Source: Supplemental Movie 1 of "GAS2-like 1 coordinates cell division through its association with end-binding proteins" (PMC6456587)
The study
The authors work in U2OS human osteosarcoma cells and ask whether G2L1, a protein with an actin-binding domain and a microtubule-binding region, has a part in cell division. They use tagged full-length and mutant G2L1, knock-down and live imaging.

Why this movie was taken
It is the live-cell look at full-length G2L1 in a dividing cell, with no knock-down. The cells express GFP-tagged full-length G2L1 (G2L1-FL) and mCherry-tubulin, which marks microtubules (MTs), and sit on fibronectin-coated glass. Actin is not labelled. Three panels show the same field: left, MTs in grey; middle, G2L1-FL in grey; right, merge with MTs green and G2L1-FL magenta. Spinning disk confocal, 60x objective, one image every 10 min. The printed clock (h:min:s) runs from 00:00 to 14:30 h over 88 frames; the legend says 16 h. Scale bar 10 µm.

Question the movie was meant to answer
Where is G2L1 in the cell, relative to the microtubules, before, during and after division, and does its distribution change?

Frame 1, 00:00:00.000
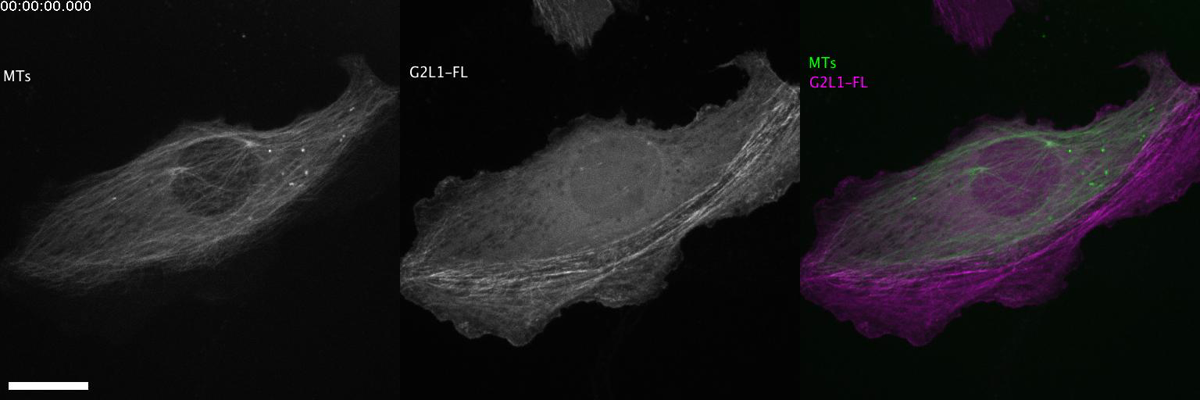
U2OS cells crawl and divide by coordinating two filament systems. Microtubules organise the interior and later build the spindle and midbody, while actin with myosin forms stress fibres, then the mitotic cortex and cytokinetic ring. G2L1 can in principle bind both, so the movie asks which structures it occupies as each is dismantled and rebuilt through division.

The cell is still spread and has not entered open mitosis: a long microtubule array fills the cell body, and the nucleus excludes mCherry-tubulin, so its envelope is intact. Microtubules converge on two separate foci over the nucleus, probably centrosomes that have already moved apart, which would fit G2 or early prophase. Small G2L1 spots coincide with both foci; other work has placed G2L1 at centrosomes and linked it to their separation.

Most structured G2L1, however, lies along thick, gently curved bundles on one flank and in the ruffled lamella beyond, where microtubules are sparse. These are probably stress fibres, though actin is unlabelled. The remainder is diffuse in cytoplasm and nucleus, with little tracing of the microtubule lattice. Full-length G2L1 therefore appears to favour actin at this stage, though overexpression could exaggerate that pattern.

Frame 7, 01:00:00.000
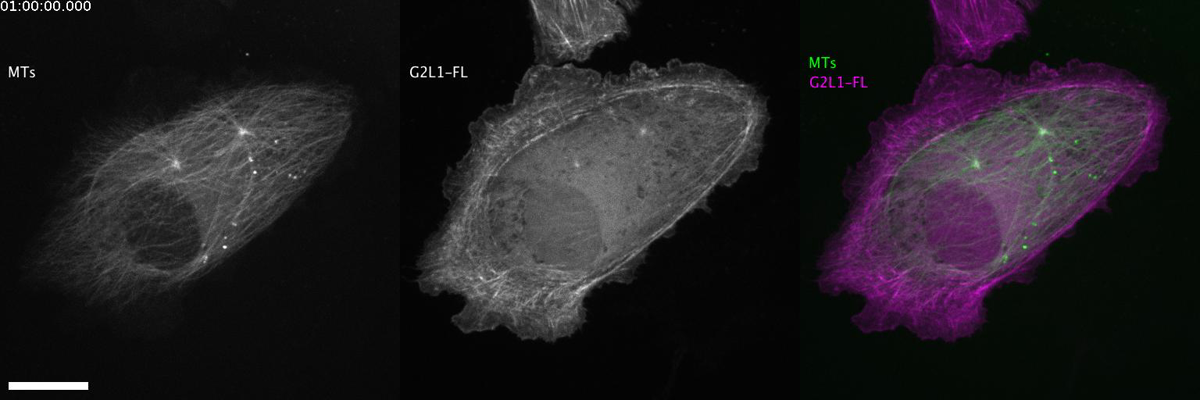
The cell is still in interphase and is reorganising how it spreads on the glass, with G2L1 following the remodelled bundles rather than the microtubules. Within the first 30 min its far end pulls in, and from about 10 min a new ruffled lamella grows out along the opposite flank. The thick G2L1 bundles thin out as that end retracts, while new curved ones assemble at the lamella's inner edge until they nearly encircle the cell body. They resemble contractile actin arcs, probably formed by actin flowing inward from the edge. Microtubules largely stop at this band.

The nucleus moves away from the two microtubule foci, which keep a nearly constant separation of about 9–10 µm. With the nucleus still excluding tubulin, this makes my earlier early-prophase option unlikely; G2 remains possible. Both foci now sit as clear asters and retain G2L1, supporting a small centrosomal pool, though focus may contribute to their sharper appearance.

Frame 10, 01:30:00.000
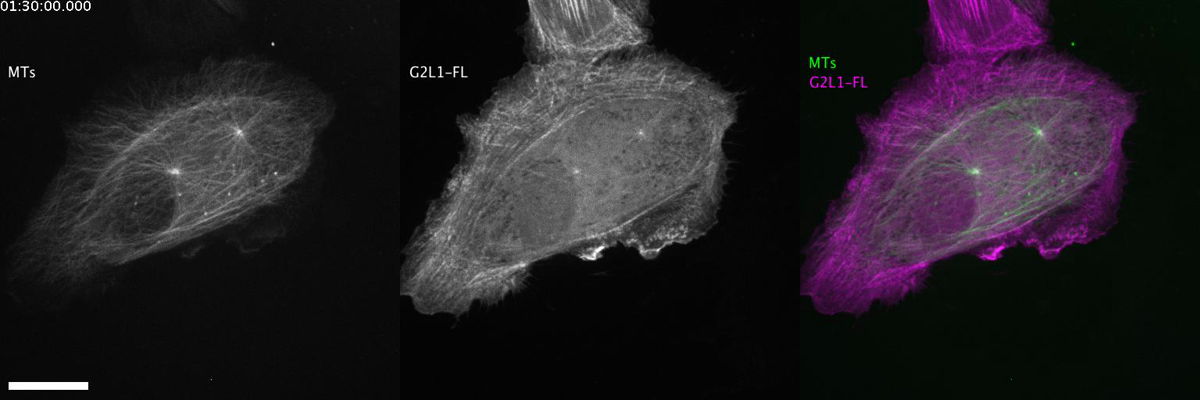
The cell remains in interphase and is shifting its protrusive activity around its margin, with G2L1 following the peripheral bundles and ruffles. The lamella near the nuclear end draws back on one side by 01:20, leaving thin, probable retraction fibres, while the opposite lamella spreads until it meets the neighbouring cell. On the flank bounded by a taut G2L1 bundle, a new ruffled sheet erupts mostly in the last 10 min. Its folds are rich in G2L1, consistent with fresh actin assembly, though fold thickness adds brightness.

The encircling G2L1 band is sharpest around the nuclear end at 01:10, then loosens there into finer strands, as expected if actin arcs turn over within minutes. Microtubules now fan past it into the lamella, and some run alongside it, so my earlier remark that they largely stop there was too strong.

Both asters keep their G2L1 spots and stay about 9 µm apart beside a tubulin-excluding nucleus, giving no sign of mitotic entry.

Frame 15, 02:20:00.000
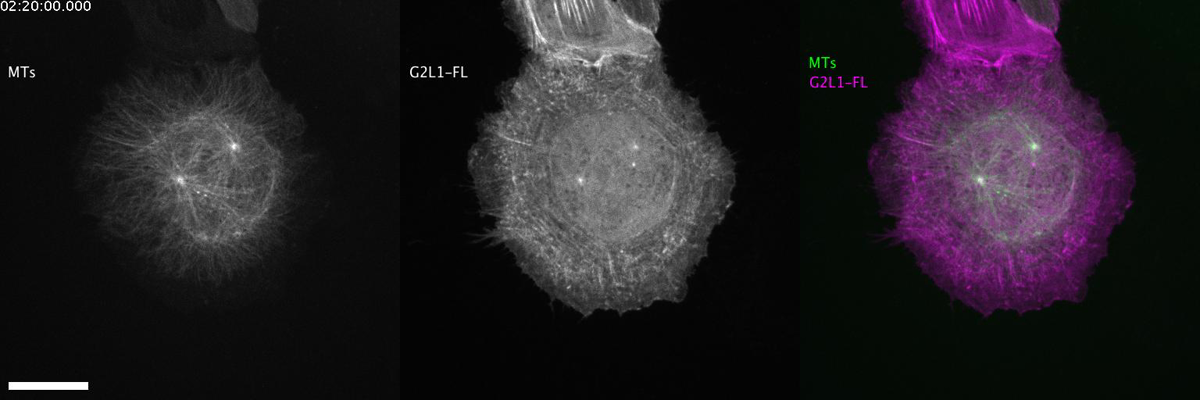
The cell loses its elongated polarity and becomes a disc. Its trailing tip pulls in within 10 min, while the new ruffled sheet spreads along the opposite flank. Lamella surrounds nearly the whole cell by 02:00, leaving thin, probable retraction fibres on one side. Without its long axis, the microtubule array also becomes radial, with some microtubules curving around the rounded cell body.

G2L1 follows this actin-like remodelling. The thick, taut flank bundles, strong until 01:40, give way to fine concentric strands, short radial bundles and spots in the lamella, probably as tension is shared around the margin. The radial pieces may be adhesion-anchored fibres. Faint G2L1 rays leave one centrosomal focus at 01:40 and 02:00, hinting at limited microtubule binding there.

The foci remain 8–9 µm apart, without a spindle. The nuclear shadow is indistinct by 02:20; focus or nuclear repositioning could explain that, and the broad lamella argues against mitotic rounding, though late G2 remains possible.

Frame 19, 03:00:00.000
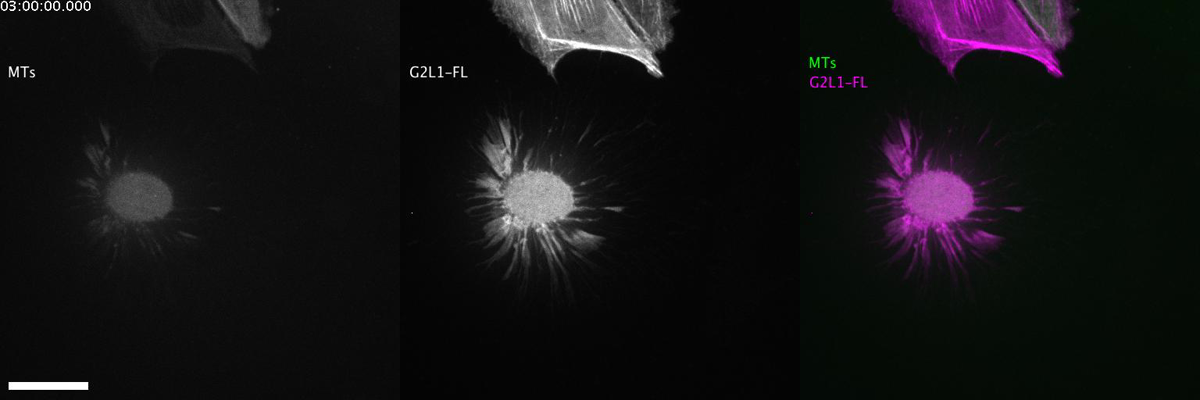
The cell rounds up, almost certainly to enter mitosis. It stays spread until 02:40, when its two asters lie only about 7 µm apart. By 02:50 just one aster, still with its G2L1 focus, is in view, while long microtubules continue to fill the lamella. The G2L1 strands and spots there have largely blurred into haze, the cell body is brighter and more compact, and the neighbour contact is parting into fine threads. The lamella then collapses within 10 min, leaving a footprint about 8 µm across ringed by retraction fibres. In other cells, CDK1–cyclin B1 drives this by degrading the adhesion protein kindlin [PMC9106588], while RhoA and myosin stiffen the cortex.

G2L1 persists along the retraction fibres, which are typically actin-rich, and fills the body diffusely. Only faint tubulin signal follows these fibres, with no resolved microtubules. The body has probably risen above the focal plane, so missing asters do not mean microtubule loss, and spindle and cortex cannot be judged.

The 02:20 lamella misled me: the cell was probably already in late G2 or prophase. Detachment or death remains a less likely alternative.

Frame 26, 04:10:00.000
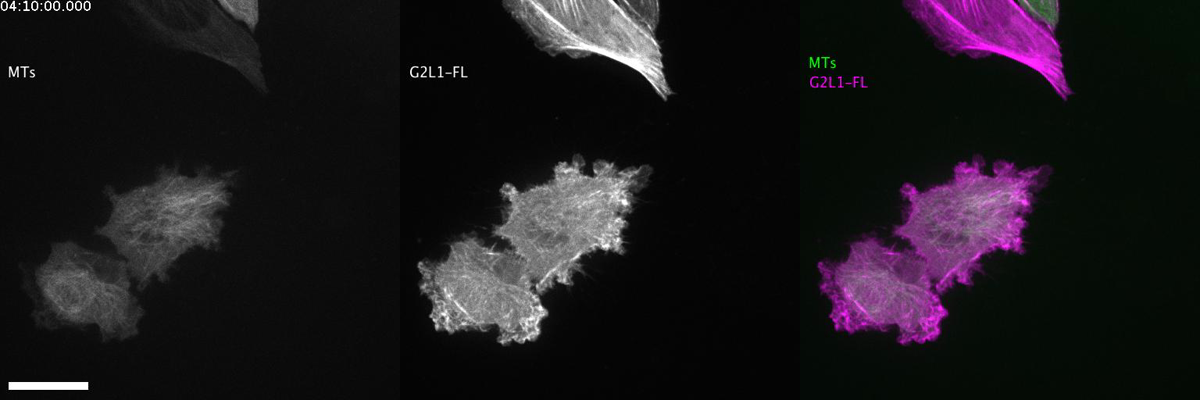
The cell completes division and its two daughters respread, which rules out my detachment-or-death alternative. Until 03:40 the mother stays rounded, its footprint shrinking to about 4-5 µm as most G2L1-rich retraction fibres thin out or disappear. Spindle and furrow stay above the focal plane, so this movie cannot show G2L1 there.

At 03:50 blebs ring the footprint and a second, smaller blebbing patch touches down nearby, probably the other daughter. Blebbing during anaphase and cytokinesis is common in other cells, where pressure outruns cortical anchoring. By 04:00 both daughters flatten quickly, as expected when falling Cdk1 activity allows adhesion and Rac-driven protrusion.

G2L1 concentrates in ruffles, blebs and a few straight peripheral bundles, again actin-like. By 04:10 interphase-like microtubule arrays have rebuilt, and fine curved G2L1 strands in the cell bodies resemble them, suggesting some microtubule association, though bleed-through could contribute. The daughters still adjoin, but no midbody is resolved.

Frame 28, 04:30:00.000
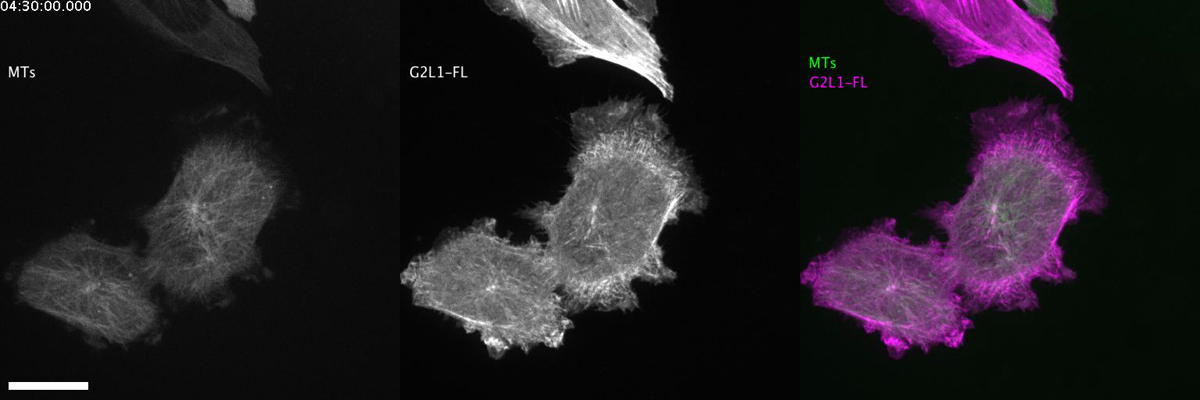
The daughters move from blebbing to organised, actin-like spreading while each rebuilds a centrosome-centred microtubule array. By 04:20 each shows one main aster with a G2L1 focus, as expected if each inherited one of the mother's two centrosomes. The asters may simply have entered the focal plane, so this need not be new recruitment.

In the daughter nearer the neighbour, a lamella spreads behind a G2L1-rich arc at 04:20. By 04:30 short, mostly radial G2L1 fibres fringe its front and rear, probably new actin bundles linked to adhesions. A taut bundle spans its concave flank, then shortens as that flank fills out. The sister loses many blebs and strengthens a bundle along its outer flank.

At 04:30 a few straight G2L1 segments lie on or beside microtubules below the first daughter's centrosome. Most comparably bright microtubules lack this signal, so bleed-through now seems less likely; selective association with stable or bundled microtubules is possible. The daughters remain in contact, without a resolvable midbody.

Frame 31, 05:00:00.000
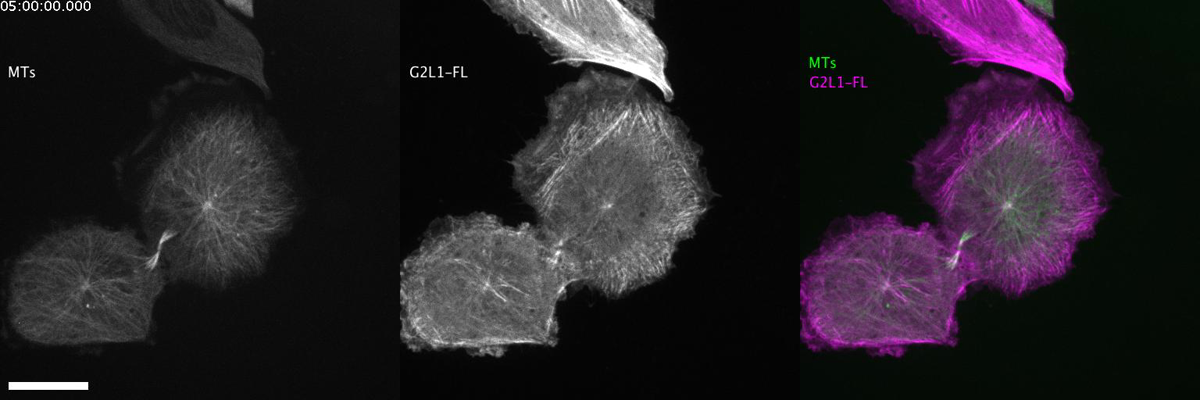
The daughters are still joined by an intercellular bridge, so abscission is incomplete. A microtubule bundle emerges between them at 04:40 and by 05:00 forms two splayed halves meeting at a narrow waist, probably the midbody. It was probably above the focal plane earlier and came down as the cells flattened. G2L1 overlaps it unevenly, strongest in the sister's half, which argues against simple bleed-through, though nearby cortical actin may contribute.

Microtubule-associated G2L1 also looks more convincing: in the sister, straight G2L1 rays leave the centrosome along a few microtubules at 04:50 and 05:00, while most others stay unmarked. Perhaps G2L1 selects stable or bundled ones.

Elsewhere its pattern remains actin-like. The first daughter rounds out and widens its lamella, where short G2L1 fibres align at 04:50 and become long parallel bundles by 05:00, probably fusing under myosin tension into stress fibres. The sister's blebs give way to low ruffles, and a taut bundle straightens its outer flank.

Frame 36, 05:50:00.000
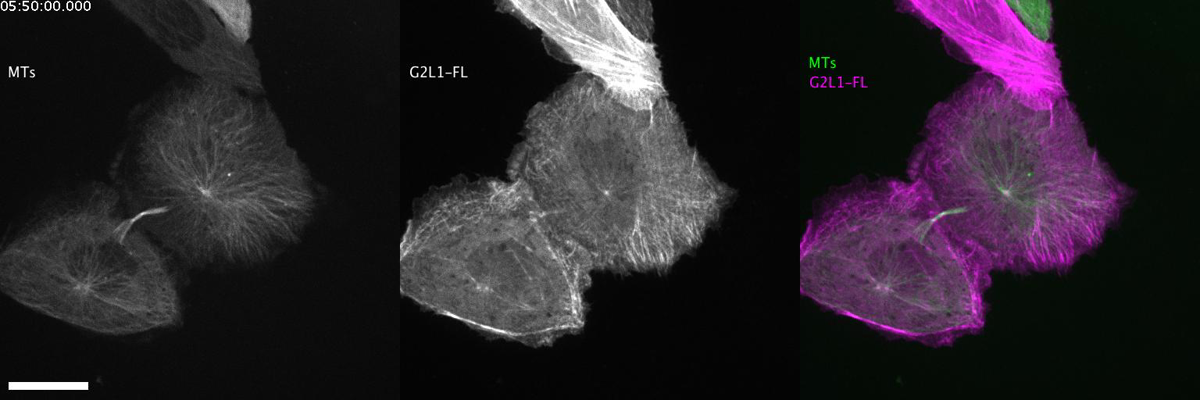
The daughters keep spreading but stay connected, so abscission has not occurred two hours after their respreading began. The bridge microtubules remain bundled and, by 05:40, bend between the cells, suggesting little stretching tension. G2L1 concentrates at the bridge's narrow waist rather than along its arms: at 05:10–05:20 two spots about 1 µm apart lie on either side of it, and foci roughly twice as bright as their surroundings remain there through 05:50. This fits a midbody-associated pool, although cortical actin in the bridge could contribute.

In the sister, low ruffles broaden into a lamella backed by curved G2L1 bundles at 05:20–05:30, probably actin arcs. A taut bundle strengthens along its outer flank as it becomes wedge-shaped. The first daughter loses its long diagonal bundles and gains finer, largely radial strands as its lamella evens out.

The sister's centrosomal G2L1 rays thin after 05:10, so that association is limited and changeable, though focus may contribute. At 05:50 its focus resolves into two spots about 1 µm apart in both G2L1 and tubulin, possibly separating centrioles. Tubulin-poor nuclei become clearer, probably as the cells flatten. The neighbour spreads onto the first daughter from 05:40.

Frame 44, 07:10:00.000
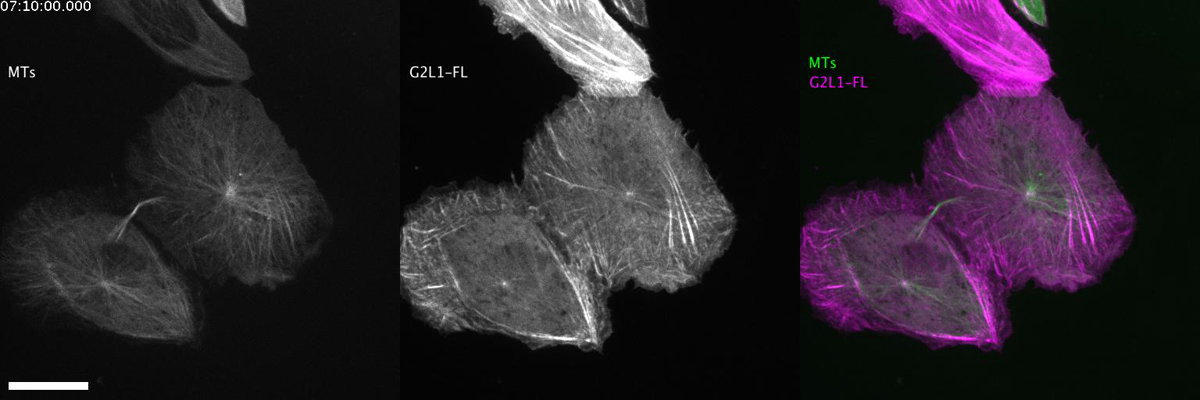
The daughters shift from spreading to building tension while still linked, and their centrosomes transiently split. The sister's pair of spots, positive for both G2L1 and tubulin, moves about 2 µm apart by 06:20–06:40 and reunites by 06:50; at 06:50 the first daughter shows a closer pair. They are probably mother and daughter centrioles disengaged after mitosis, one carrying most of the aster, so G2L1 appears to mark both.

In the first daughter, many short G2L1 fibres at the margin away from its sister give way to fewer, longer bundles by 06:20, and by 07:00–07:10 to a few thick parallel ones along that flank. They are probably actin fibres fused and extended inward by myosin pulling against adhesions. Some microtubules run alongside them by 07:00, which could reflect guidance or G2L1 cross-linking, though bleed-through is possible. A G2L1 strand from the opposite edge lengthens from 06:30 until it passes the centrosome; its bright, tapered outer end suggests a stress fibre, though near the centrosome it cannot be told from a ray.

The sister strengthens a bundle facing the first daughter, then widens its far lamella.

Bridge microtubules thin but stay kinked and continuous. Their arms lose G2L1, yet a small G2L1 spot stays at or just beside the waist, within about 1 µm. Abscission is not evident.

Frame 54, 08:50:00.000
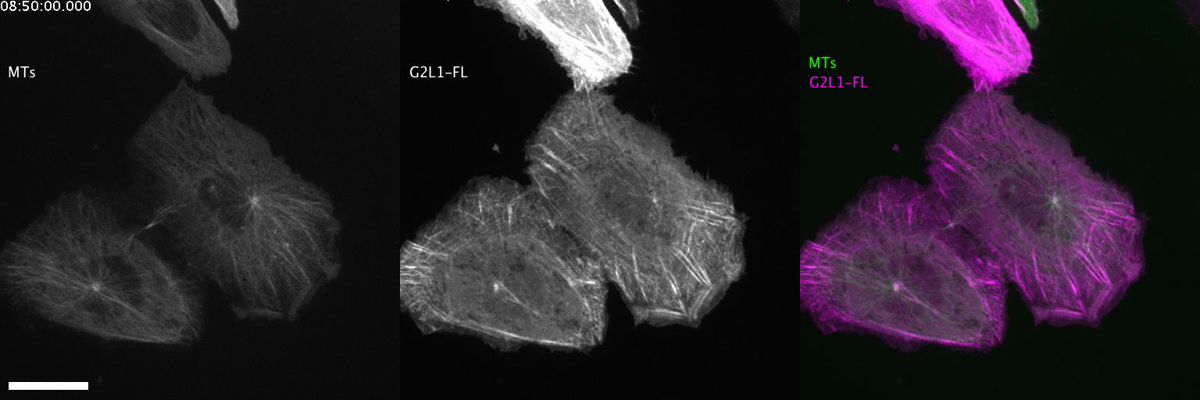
The first daughter redistributes its contractile load, and its centrosome briefly gains G2L1 rays. Its thick flank bundles shorten by 07:40 and are gone by 08:00. Many shorter G2L1 fibres then anchor around the opposite flank and the far margin, and by 08:50 some border straight or concave edges. These are probably actin bundles rebuilt on new adhesions.

At 08:00 several curved G2L1 rays leave this daughter's centrosome. They dwindle to one or two by 08:30 and almost vanish by 08:50, while the microtubule aster persists. Their curvature and shared origin suggest microtubules rather than stress fibres, and support selective binding, though focus may contribute. The sister's centrosome gains one bright G2L1 segment by 08:20, along one of its strongest microtubule tracks, and keeps it through 08:50, so such binding need not be fleeting.

The neighbour draws back, narrowing its contact to a few G2L1-rich strands from which fibres run into the first daughter, consistent with a junction under tension. The sister's bundle facing its twin dissolves after 08:00.

Bridge microtubules thin and straighten but still reach across at 08:50, so severing is not evident. G2L1 is sparse along their arms, but a compact spot, nearly twice the surrounding brightness, stays beside the waist and coincides with it by 08:50.

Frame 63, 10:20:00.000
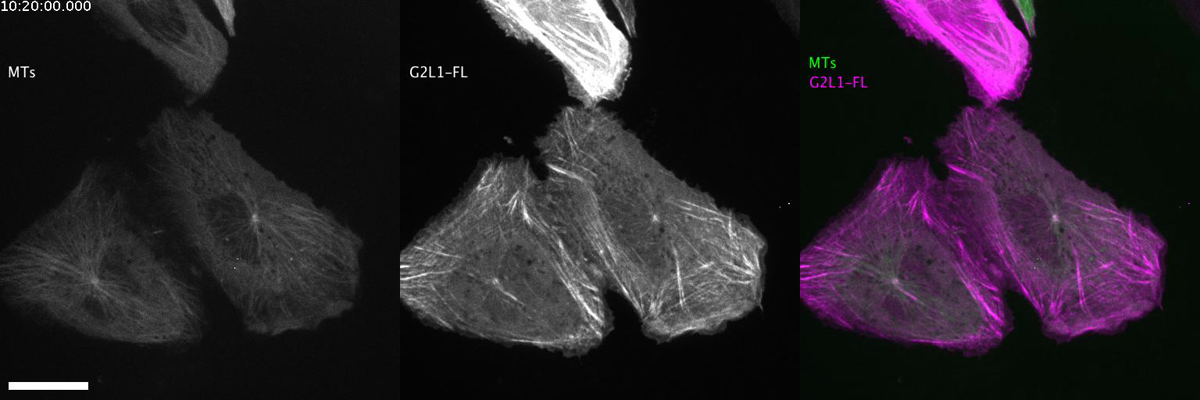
The daughters finally lose their microtubule link, consistent with abscission more than five hours after respreading began. The thinned bridge still spans the gap at 09:00. By 09:20 the sister's arm no longer reads as a bundle, while the first daughter's still splays from the waist; that arm disappears between 09:40 and 10:00, leaving a rod 1–2 µm long between the cells, perhaps a midbody remnant. Successive cuts on the two sides of the midbody are common in other cells [PMC10908825], where ESCRT-III and spastin act; a thin membrane tether could persist unseen. A G2L1 spot sits on the waist at 09:00–09:10, about twice its surroundings, and fades after 09:20, so G2L1 remains at the midbody until about the time the link fails.

Both cells now brace against their facing edges. In the first daughter, long parallel G2L1 bundles, probably stress fibres, assemble along that flank by 09:20, are strongest around 09:50–10:00, then thin. The sister draws into a triangle, with thick bundles converging on its new apex. The neighbour contact becomes tenuous and loses its fibres by 09:30, but fibres run from it again by 09:50–10:20, so it probably regains load.

Fine G2L1 rays surround the first daughter's centrosome again, and the sister's bright segment persists, though focus may contribute.

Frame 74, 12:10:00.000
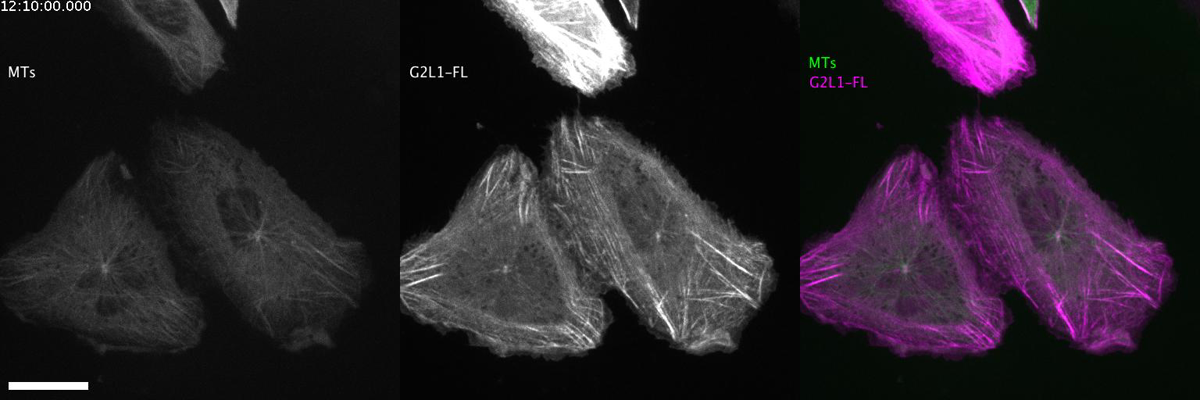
The daughters now behave as separate interphase cells, and the first also breaks from the neighbour. No microtubule bridge reappears between the daughters, supporting abscission; the short tubulin rod between them, without an obvious G2L1 spot, remains until about 11:10 and is gone by 11:30, as expected if a midbody remnant is lost or moves out of focus. The neighbour contact narrows by 11:00 and parts by 11:20, leaving a thin G2L1-positive tether, probably a retraction fibre. The first daughter's freed end ruffles briefly, while its fine crossed G2L1 fibres become fewer, thicker bundles, many pointing toward the edge. These are probably actin bundles anchored at new adhesions.

Elsewhere in this cell, the flank bundles consolidate into a long, taut one, fine parallel fibres persist along the side facing the sister, and by 12:10 a G2L1 band lines the opposite edge, perhaps an actin arc. The sister's thick apex and flank bundles weaken after 11:30, leaving finer strands around its margin.

The sister's centrosomal G2L1 segment fades after 11:00, having lasted more than two and a half hours. Rays around the first daughter's centrosome stay faint and vary from frame to frame, clearest around 11:30, while the aster and G2L1 focus persist. The microtubule association therefore remains minor, with focus still a caveat.

